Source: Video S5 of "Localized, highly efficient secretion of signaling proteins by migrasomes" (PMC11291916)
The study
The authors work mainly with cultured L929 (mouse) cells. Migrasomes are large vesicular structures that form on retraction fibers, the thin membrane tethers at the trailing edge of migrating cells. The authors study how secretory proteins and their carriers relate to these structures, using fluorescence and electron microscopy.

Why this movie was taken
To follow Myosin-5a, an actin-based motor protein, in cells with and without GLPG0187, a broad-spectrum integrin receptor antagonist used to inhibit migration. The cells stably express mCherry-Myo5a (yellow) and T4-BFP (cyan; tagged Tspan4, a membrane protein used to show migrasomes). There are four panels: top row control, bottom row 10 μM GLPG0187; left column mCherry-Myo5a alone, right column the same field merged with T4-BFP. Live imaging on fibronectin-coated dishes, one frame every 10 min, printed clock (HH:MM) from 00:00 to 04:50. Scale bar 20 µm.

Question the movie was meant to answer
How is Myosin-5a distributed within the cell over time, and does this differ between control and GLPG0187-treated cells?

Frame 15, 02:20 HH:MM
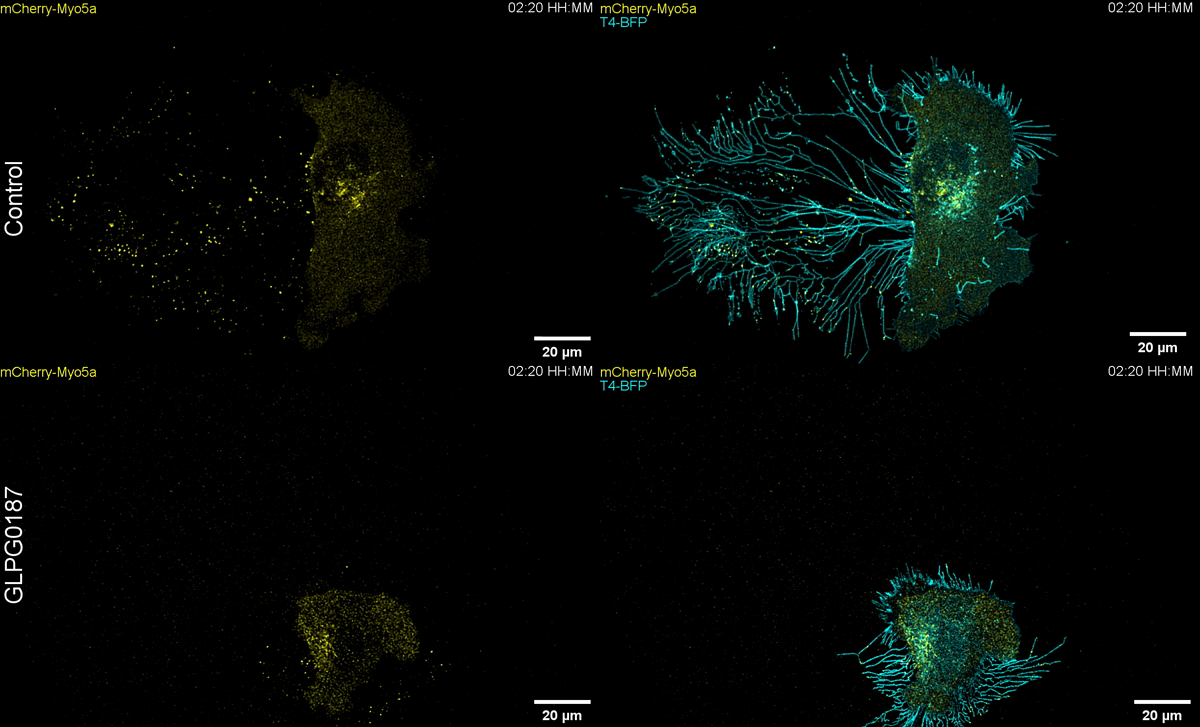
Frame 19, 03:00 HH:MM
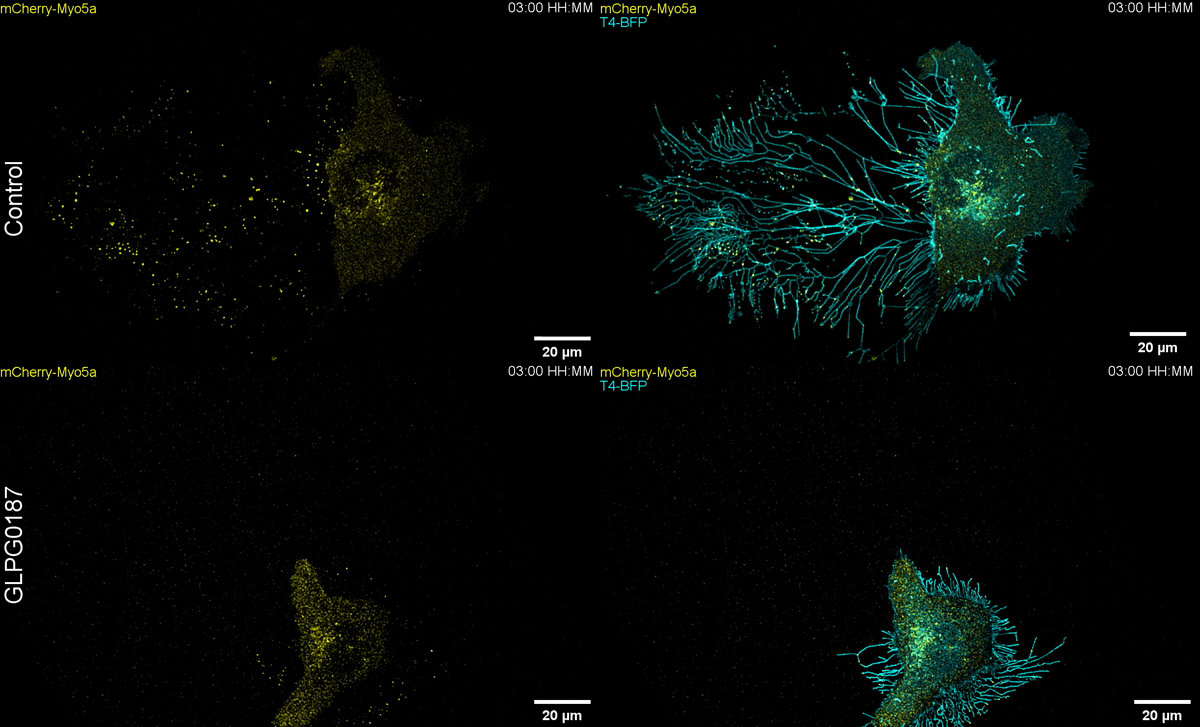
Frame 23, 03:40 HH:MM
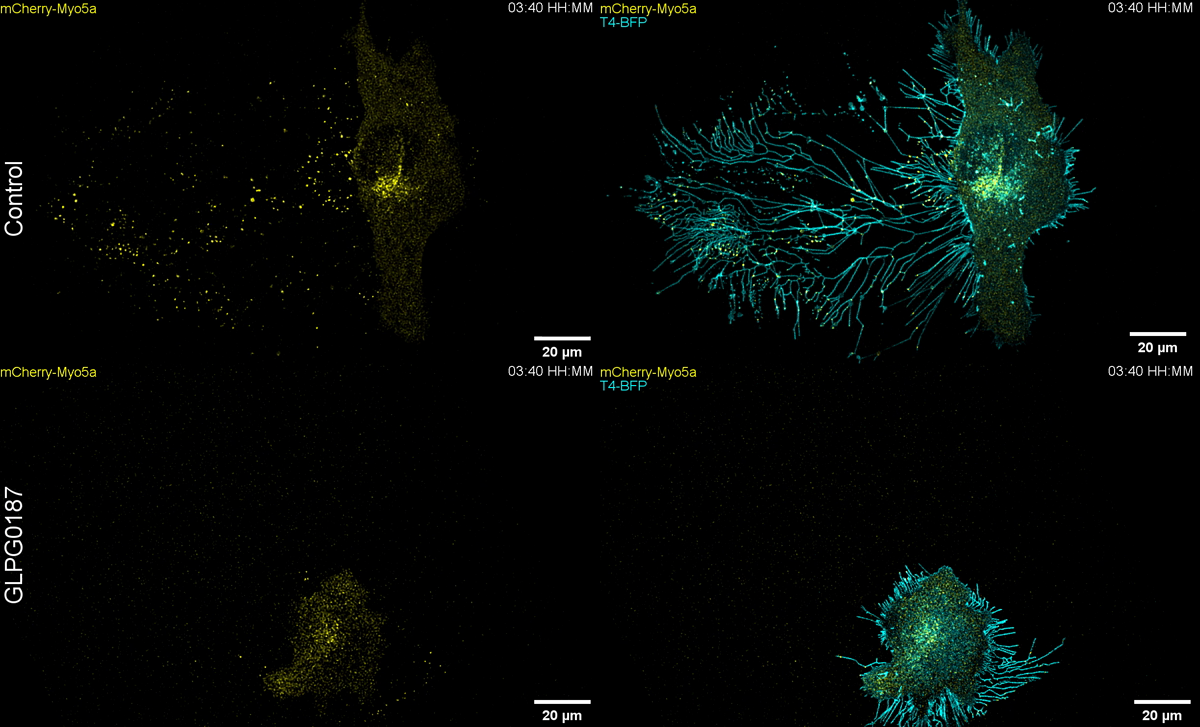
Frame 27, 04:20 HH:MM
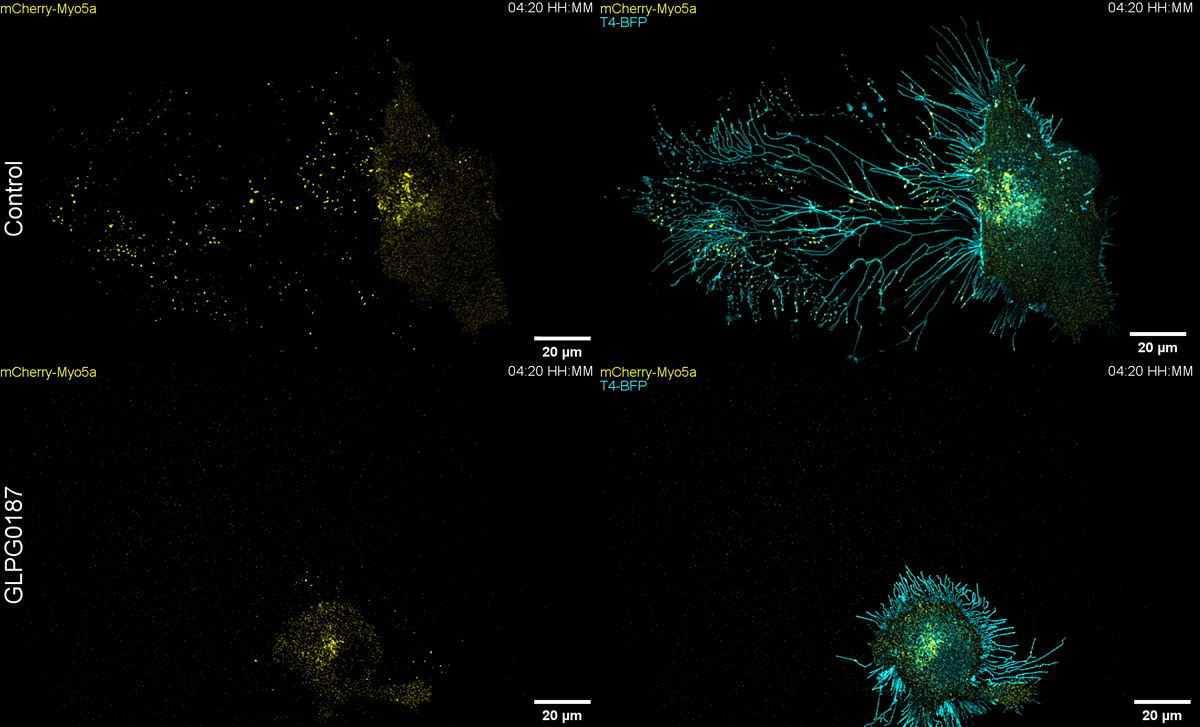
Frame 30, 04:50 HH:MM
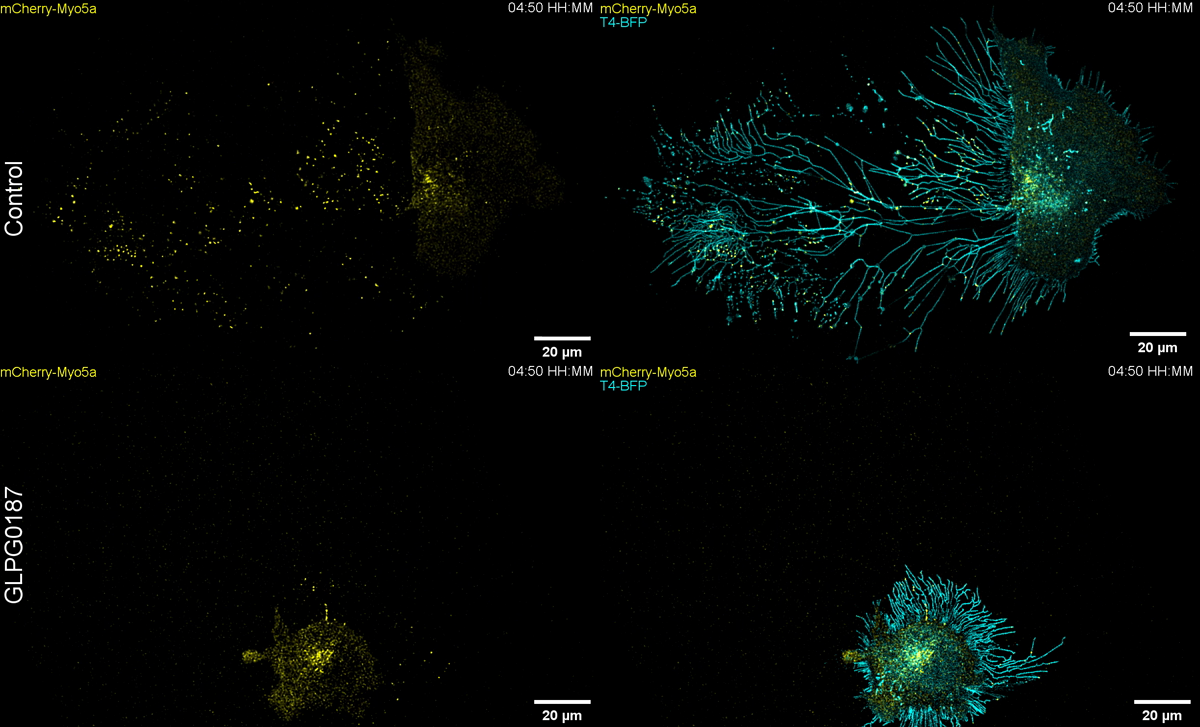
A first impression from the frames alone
Fibers of one cell load Myosin-5a very unevenly depending on which edge made them. Seen: by 03:40-04:50 the fibers behind the nucleus-side rear carry many Myosin-5a puncta, while fibers left by the flank arms and withdrawn front lobes carry few, though they are bright for Tspan4. Inference: making a fiber is not sufficient for loading. Loading may need a nearby carrier supply, slow retraction, or actin of suitable polarity at the fiber base. This would be a within-cell sorting rule that the two-condition comparison does not address.

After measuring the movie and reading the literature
Trailing fibers fill mainly behind the cell center
In one filmed cell the motor Myosin-5a, and in a second cell the carrier marker Rab8a, collected mostly on the recent trailing fibers left behind the cell's central carrier store, while recent fibers left to the sides carried few bright spots; the cause is untested.

What speaks against the finding comes first. In the one Myosin-5a cell of this movie, fibers uncovered in frames 1-10 show no loading contrast (ratio 0.84, 0.44-1.58), a lower-flank patch is well loaded, and neither of the two other Myosin-5a movies clearly repeats it: S3 shows a mild bias and S4 cannot be tested. The paper's Fig. 3a shows another cell with Myosin-5a over most of its trail.

Within those limits the pattern is there. On fibers uncovered from frame 16, counted at frame 30, the band behind the nucleus and carrier store has 60 puncta on 420 um and all other fibers 22 on 633 um, 14.3 against 3.5 per 100 um. I chose that band after seeing the profile; a symmetric band gives 11.2 against 5.0. Corridor fibers are also somewhat brighter for Tspan4 (113 vs 92), so membrane amount is a confound. The contrast survives in the two brighter thirds of fibers (16.3 vs 5.3 and 16.1 vs 1.2), not in the dimmest, where the corridor has only 23 um.

A second cell with a different cargo agrees. In S6, fibers uncovered during the movie hold 18 Rab8a puncta on 167 um within 15 um of the store's lateral position and none on 268 um farther out; at a lower threshold, 23 and 6. Large Tspan4 migrasomes on its flanks look empty of Rab8a. So the count is one Myosin-5a cell and one Rab8a cell. In S7, 27 of 79 migrasomes hold Rab11a, without a lateral test.

The cause is untested. Local supply fits the paper's account that Myosin-5a gathers at the edge and enters fibers from there, and Myosin-5a inside a stretch of edge predicts puncta behind it (rho 0.33, barely above the shift controls). But lateral offset predicts as well, the two peaks do not coincide, plain distance fails, and at matched distance the two sides differ, 15.5 against 4.0. Slower retraction is neither established nor excluded. Actin polarity cannot be seen here.

The nearest paper I opened is the source. It plots polarization within the cell body and shows these cells in Fig. 5, but no loading per fiber; supplements S1-S4 concern other experiments. What is left as new is a within-cell difference among fibers, seen in two cells, which largely follows from the paper's own model. Many cells, with store and actin tracked and speed matched, would decide it.

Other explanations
1. Fiber type, branching or actin polarity differing along the margin (about 20%). For: the one-sided empty zone close to the pool. Against: nothing measured; no actin label. 
2. Retraction speed or residence time (about 15%). For: density falls with mean retraction over 20 columns, rho -0.49, though speed spans only 1.8-3.1 um/10 min. Against: tile speed rho about 0; frame-level edge retraction rho about 0 to 0.09. 
3. More membrane or thicker bundles in the corridor, or detection limits (about 10%). For: blue is higher in the corridor and correlates with density. Against: contrast persists within the two brighter blue thirds. Display cut-off may hide weak puncta; focus cannot be checked in single planes. 
4. Fiber age (about 5%). For: density falls with time laid in the middle period, rho -0.53, 22 tiles. Against: among the youngest fibers rho -0.01, and contrast holds within the recent period.

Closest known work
PMC11291916 (source; opened, Introduction, Results excerpts, Methods): nearest. Same: rear polarization, edge clusters feeding fibers by Myosin-5a. New: within one cell, puncta per fiber length differs by the edge segment that laid the fiber. 
PMC11473597 (review; opened at matched words): restates that carriers polarize to the rear and enter migrasomes; the one matched passage says nothing on differences among fibers. 
PMC9950420, PMC10397319, PMC7617726: abstracts only, not opened; about migrasome formation. Six searches, titles and abstracts only, found no report of lateral loading; weak evidence of absence.

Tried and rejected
Corrected from my first version: the S6 frame 23 fiber length beyond 20 um is 459 um, not 536; and T4 brightness is not the same inside and outside the corridor. First body masks held islands and fiber bundles and were remade. Distance to pool failed; lateral offset gave rho -0.25 (all), -0.39 (most recent), but -0.06 for fibers laid in frames 1-10 and -0.18 for the middle period. Nucleus tracking failed, so 'nuclear side' rests on the visible dark nucleus. A check's rim strip included edge puncta; a check moved it inward. A check crashed and was rerun as a check. The GLPG0187 cell was not tested: little new trail, and cut by the frame border.

